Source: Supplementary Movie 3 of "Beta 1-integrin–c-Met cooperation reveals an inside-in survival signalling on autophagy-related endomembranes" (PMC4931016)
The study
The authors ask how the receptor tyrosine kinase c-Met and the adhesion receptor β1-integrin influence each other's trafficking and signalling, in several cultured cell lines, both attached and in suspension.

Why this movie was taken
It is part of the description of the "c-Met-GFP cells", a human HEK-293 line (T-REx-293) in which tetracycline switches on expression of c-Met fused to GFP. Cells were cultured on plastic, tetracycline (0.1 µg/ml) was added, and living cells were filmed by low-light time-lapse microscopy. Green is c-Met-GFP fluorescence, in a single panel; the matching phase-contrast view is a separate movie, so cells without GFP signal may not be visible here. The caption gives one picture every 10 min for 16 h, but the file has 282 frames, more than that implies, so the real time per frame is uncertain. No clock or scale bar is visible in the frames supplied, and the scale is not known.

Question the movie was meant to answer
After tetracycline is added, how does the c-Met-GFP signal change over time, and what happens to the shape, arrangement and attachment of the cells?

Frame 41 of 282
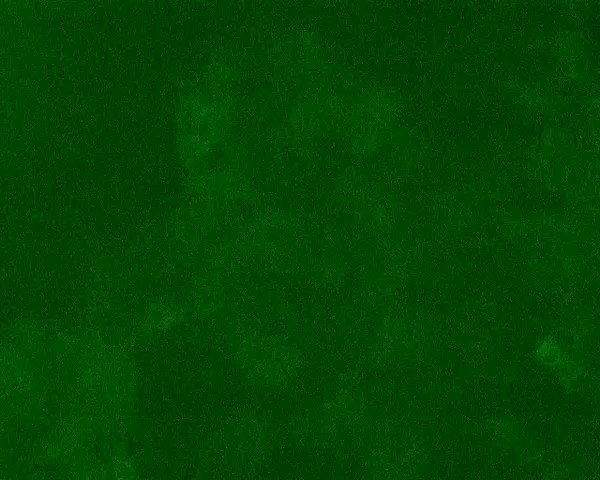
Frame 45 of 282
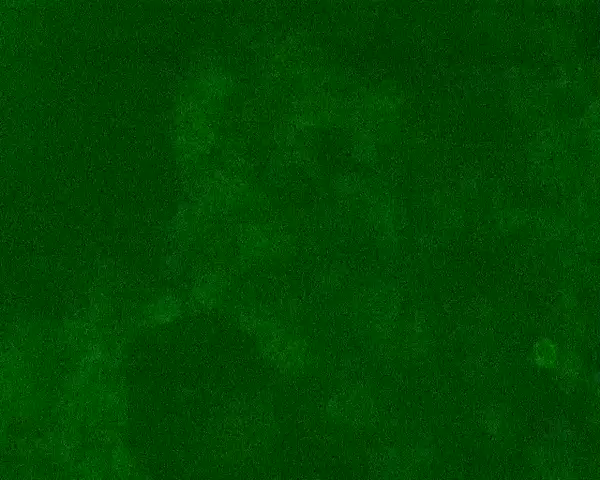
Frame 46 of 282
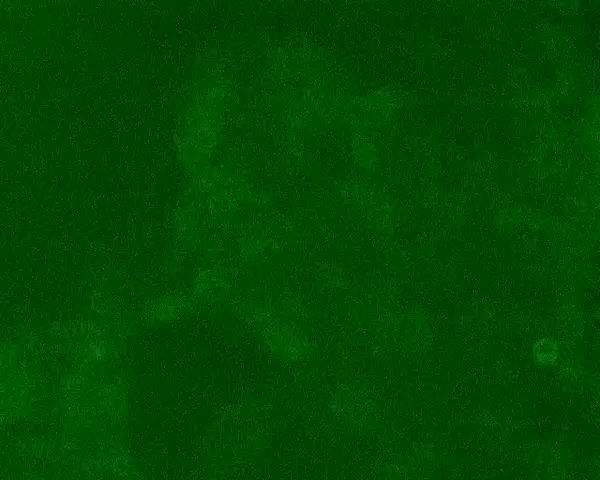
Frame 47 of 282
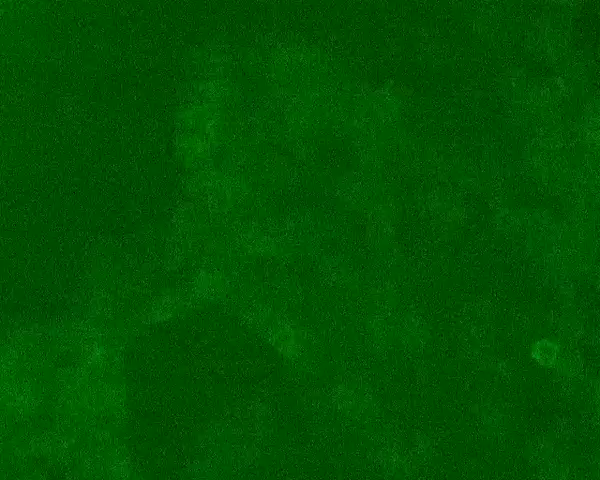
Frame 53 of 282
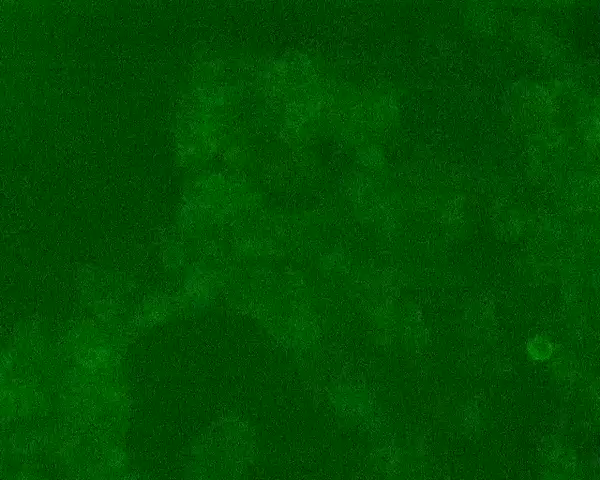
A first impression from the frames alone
Receptor-expressing cells turn from a spread sheet into cohesive, weakly spread aggregates that persist without wholesale disintegration. Seen: a patchy sheet (frames 41-57) becomes cords (about 90-108), then compact aggregates of rounded, rimmed cells by 219. The aggregates are still cohesive at 282. Known: c-Met signalling is usually linked to spreading, scattering or integrin activation, and many adherent cells die when matrix grip is lost. Inference: cells making c-Met-GFP shift from substrate grip to cell-cell cohesion and mostly tolerate it. This is the opposite of classical scattering. HEK-293 cells adhere weakly, and no uninduced control is shown.

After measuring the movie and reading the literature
Cells making active Met let go and clump
In the one field filmed, human cells made to produce the receptor Met pull off the plastic as a sheet and round up into clumps, three of four of which stay compact to the end, which is what the authors made the movie to show.

What the film cannot test comes first: it is one field, without an uninduced, GFP-only or kinase-dead control, viability dye or adhesion assay. Its phase companion is the same field, so there is no independent repeat.

Within that field the first reader is right about what happens. A near-confluent sheet opens holes, draws into cords and rounds into thick clumps. Phase proves real retraction: cell-free area rises from about 0.1 to 0.41 by frame 216 while GFP climbs from noise to a plateau. Three of four main clumps at frame 219 are still compact at 282, one of them partly out of frame; the fourth loosened, its GFP area falling from 9,208 to 5,268 pixels. Retraction is already visible at frames 30-41, when GFP is barely detectable.

The interpretation is partly supported, mainly by the paper's own controls. The authors state that Met-GFP makes cells detach into floating, viable colonies and cite this movie. Their stills show a flat uninduced colony, clumps after tetracycline, respreading within an hour of a Met inhibitor and none with a VEGFR2 inhibitor. Surface active beta1-integrin falls to about half and is partly restored by the inhibitor. That makes Met kinase activity the likely cause of lost grip. Two parts of the reader's inference remain open. A gain in cell-cell cohesion was not measured; contacts that simply persist are enough. Tolerance comes from a different assay: tetracycline lowers dead cells in suspension from about 40% to about 12%, dependent on beta1-integrin and ATG5, but in serum-free tubes, not in these clumps. The link from integrin internalisation to detachment is correlation.

The behaviour fits known biology. Overactive Trk receptors round HEK293 cells, reversibly and by kinase activity, and partial loss of adhesion can itself trigger rounding.

I also followed one detail not found in what I read: spread strands appear between clumps late on, with very little GFP. Nine of ten strand boxes read 0.8-6.4 counts above background, one 24. The needed comparison came out against a special meaning: 12 of 13 measurements of isolated round bodies are just as dim, and an automatic comparison found late thin cells no dimmer than the early sheet. Dimness probably reflects thickness, focus or isolation, so I claim no cell-by-cell link between Met level and spreading.

Verdict: observation confirmed in 1 field; cause supported by published controls; cohesion gain untested; already the stated purpose and result of the movie. Low interest.

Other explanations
1. Ordinary HEK-293 detachment from overgrowth, handling or filming: about 5%. For: weakly adherent line, no control film, early retraction. Against: flat uninduced colony and one-hour inhibitor rescue. 2. Light, GFP or tetracycline toxicity with dying clumps: about 4% as main cause. For: swollen spheres, small debris, GFP decline after about 219, 1 of 4 clumps loosening, no dye. Against: clumps in unfilmed stills, inhibitor rescue, lower PI with tetracycline. Some death is likely. 3. Focus or exposure making false clumps: under 1%; phase shows real cell-free area. 4. For dim late strands: thin or isolated cells giving little out-of-plane GFP about 60%; non-expressing or silenced cells about 30%; reversal as Met falls about 10%.

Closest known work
Nearest: PMC4931016 (source, opened), same film and same claim with still controls; nothing of the main finding is left as new. PMC11405271 (opened): constitutively active TrkB, also TrkA and TrkC, rounds HEK293 cells; kinase-inactive mutants do not; K252a reverses it in 30 min; pTrk-negative cells stay filamentous. Same cell type and kinase dependence; differs in receptor, transient expression and no sheet-to-clump film. PMC9624249 (opened): review restating beta1-integrin and c-Met survival signalling in detached cells. PMC10165398 (opened): partial adhesion loss triggers actomyosin rounding in HeLa; no Met. PMC4743853 (abstract only): autocrine MET and anchorage independence in MDCK.

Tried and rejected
1. 'Low GFP means spread': failed its own control. Strands 0.8-6.4 in 9 of 10 boxes (one at 24.3) against lone round bodies 0.5-7.3 in 12 of 13; empty boxes span about -2.3 to 2.3. Boxes repeat some objects across three frames, so they are not independent cells. The earlier statement that strand signal differs from aggregates (0-4 v 43-70) is mostly thickness. 2. Automatic thin-cell class: late medians 2-7, early-sheet medians 3-6, no separation. 3. A check boxes 'right spread' (-3.2, uneven background) and 'round R' (41.7, overlaps an aggregate) discarded. 4. Phase texture as occupancy, rejected for saturation. 5. Frame timing unresolved: GFP onset at frames 30-45 is 5-7.5 h at 10 min per frame, or 1.7-2.6 h if the file spans 16 h.

